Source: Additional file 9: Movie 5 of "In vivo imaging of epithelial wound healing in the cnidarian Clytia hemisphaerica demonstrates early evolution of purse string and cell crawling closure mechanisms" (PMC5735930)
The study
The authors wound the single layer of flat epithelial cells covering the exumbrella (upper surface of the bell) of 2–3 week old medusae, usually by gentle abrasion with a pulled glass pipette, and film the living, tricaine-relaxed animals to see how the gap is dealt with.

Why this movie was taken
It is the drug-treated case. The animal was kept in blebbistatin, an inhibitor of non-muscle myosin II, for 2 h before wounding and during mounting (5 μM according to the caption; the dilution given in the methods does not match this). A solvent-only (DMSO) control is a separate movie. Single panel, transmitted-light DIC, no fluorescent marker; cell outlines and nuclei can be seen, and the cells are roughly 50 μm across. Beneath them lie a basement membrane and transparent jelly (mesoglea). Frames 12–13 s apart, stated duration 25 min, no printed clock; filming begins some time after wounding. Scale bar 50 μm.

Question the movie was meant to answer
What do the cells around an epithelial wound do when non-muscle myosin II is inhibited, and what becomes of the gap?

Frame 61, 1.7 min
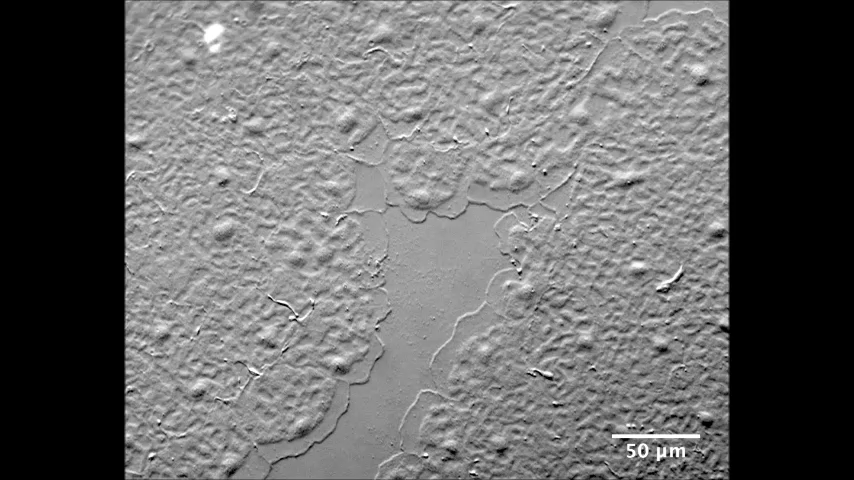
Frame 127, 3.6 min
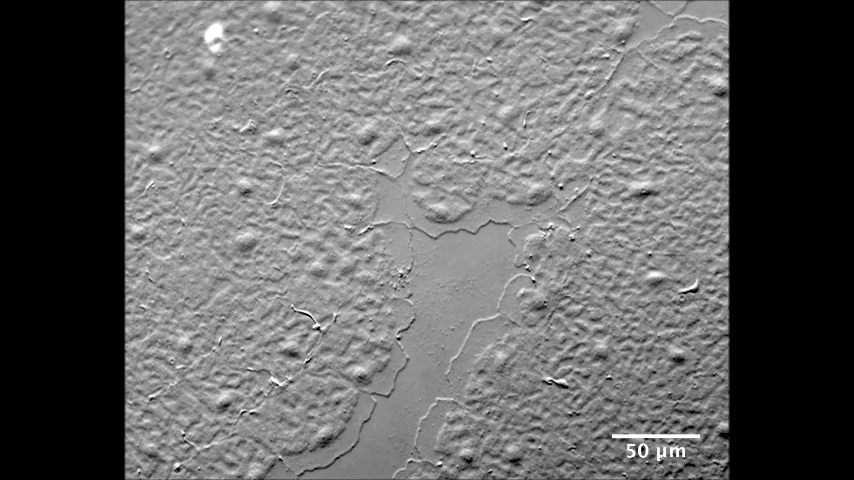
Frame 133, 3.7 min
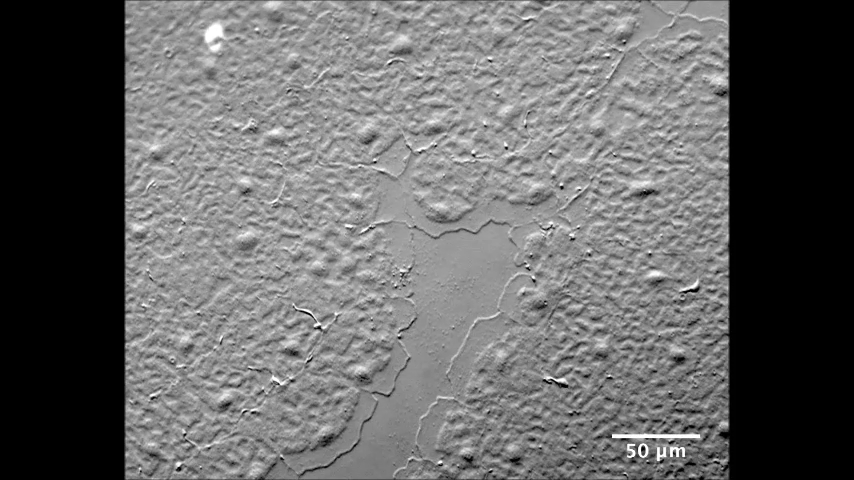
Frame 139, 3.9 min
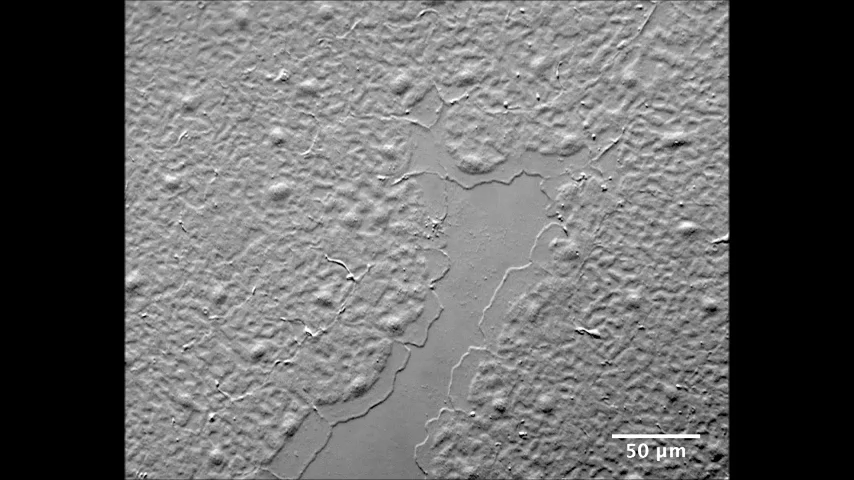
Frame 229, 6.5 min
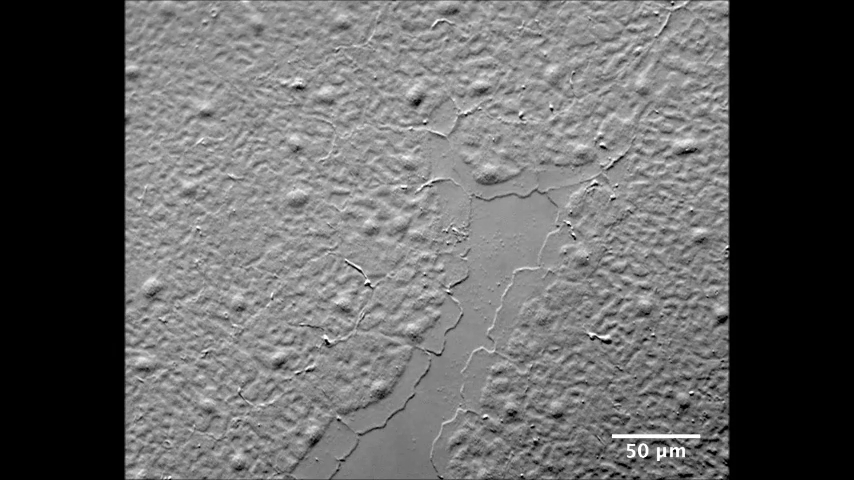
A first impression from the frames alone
A raised, branching ridge with radiating folds forms at the oldest contact despite blebbistatin. Frames: the cleft at this corner closes at about 1.7-3.6 min. It then becomes a thick ridge by about 5 min, lengthens to roughly twice that size by about 11 min, and later carries side branches and a fan of folds. Short parallel folds also appear at the left corner by about 12.8 min. This qualifies the earlier conclusion that tissue is not drawn together in the drug: the middle seam stays flat for 12 min, but the corner seam was already raised at a younger age. Inference: either some contractile force remains, or this relief is passive buckling and shear that needs no myosin II. If it is passive, radiating folds alone are not a safe sign of contraction in the solvent control.

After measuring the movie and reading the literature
A healing seam ridges up despite myosin blocker
In one jellyfish wound kept in a myosin-blocking drug, one of three seams rose into a ridge while its tissue was squeezed across the seam and not shortened along it, so this ridge alone is not good evidence that contraction survived the drug; what pushed the tissue together was not tested.

What made the ridge is not tested here: there is no height, actin or myosin signal, and squeezing alone did not predict ridges, because the middle seam narrowed by 12% and stayed flat. This is one ridge, on one of three seams, in one drug-treated animal.

The ridge itself is real. At the first frame the corner is an open cleft bordered by a free cell edge. Contact comes at 2-3 min. Relief relative to texture is 2.9 until 4.8 min, steps to 4.2 by 5-6 min and stays near 4-5; length doubles from about 20 to 40 µm by 9 min and stops. It beats the 95th percentile of random paths in 14 of 14 frames. Side branches and left-corner folds are present but weak.

The paper says contraction in linear wounds runs parallel to the wound, so I measured strain along and across seams with a tracker that recovers synthetic strains. At the drug ridge tissue lengthens along by about 5% and is squeezed across by 13%, then 8%. The half away from the open gap gives the same (+4/-12% and +8/-9%), so gap closing is not the whole story. Early on, the squeeze exceeds 14 of 14 random patches; later it ranks third of 15.

Among drug-free seams, 2 of 4 shorten along by 13-15% (DMSO; Movie 2). The DMSO feather is mixed (-4%; halves -15% and +5%). One untreated seam, Movie 1, looks like the drug ridge (+4% along, -16% across) and is smooth in Fig. 2.

Several measurements speak against a clean split. The left drug corner shortened along its seam by 6-9%. Some random drug patches shorten as much as control seams. Across strain began before the relief step. One-sided fits show little across strain. A late Movie 2 window shows the drug-like pattern too.

I favour passive folding between converging sheets at about 60%. A later Clytia paper reports no actin cables in blebbistatin, which fits. Residual contraction remains possible, especially at the left corner and given the inconsistent dose; lamella overlap cannot be told from folding.

The first reader saw the ridge, its timing and its doubling correctly, and named this explanation without choosing. Fig. 6 shows the ridge without comment. The useful residue is a caveat: a smooth ridge along a seam is not by itself contraction. The stronger warning, that control puckers may be passive, is not supported, as 2 of 4 drug-free seams shorten along themselves.

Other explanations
1. Residual myosin II contraction (about 20%). For: left-corner along-seam shortening of 5.5-8.7%; side branches; dose unclear (caption 5 µM; Methods 50 µM stock at 1:10,000 = 5 nM). Against: the ridge itself lengthens along its axis, in its closed half too. Contraction directed across the seam is not excluded.
2. Lamella overlap or thickening at the contact, alone or with folding (about 15%). For: opposing lamellae met there; a 2026 paper reports large, often overlapping lamellipodia in blebbistatin. Against: relief steps up minutes after contact. DIC cannot decide.
3. Debris, focus or a ridge already present (under 5%). Debris sits beside the seam; random-path null and texture are steady; at f3 the line is a free edge.
4. Whole-sheet bending or coverslip compression (a few per cent, may contribute). Background strain is not zero: random drug patches range -20 to +8% across.

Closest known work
Nearest opened: PMC5735930 (source). Same movie; contraction reported absent; ridge visible in Fig. 6, undescribed. Left as new: the time course of the ridge and the strain at this one seam.
PMC13329811 (opened, passages): Clytia micro- and small wounds; blebbistatin leaves lamellipodia, often overlapping, but blocks junction foci, actin cables and contraction. No ridge or seam strain in the passages read.
PMC10620158 (opened, passages): Clytia healing and ATP; no blebbistatin seam result in those passages.
Openings of abstracts only, not opened: PMC8896829, PMC9187723, PMC7616085 (Drosophila folding and buckling without, or not only by, local contraction); PMC3053312 (crawling closes wounds without purse strings). General precedent, different tissue.

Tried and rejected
Template tracking through the f495 jump failed and was restarted on the ridge.
Fold orientation by structure tensor failed its positive control: DMSO puckers at percentiles 0.84-0.89, Movie 2 at 0.23-0.69; the drug values (0.09-0.56) are not counted.
First Movie 2 strain runs started at f499 though printed as 427: f499-601 gave -2.0/-1.5% and f499-799 gave +3.4/-8.6%. They miss the early contraction; f397-601 is the main value, chosen after seeing the first runs, so this control is less independent.
Movie 1 one-sided fit on one side had 7 failed steps.
Relief at f3 (92 grey levels) is a free edge and was not used as ridge baseline.

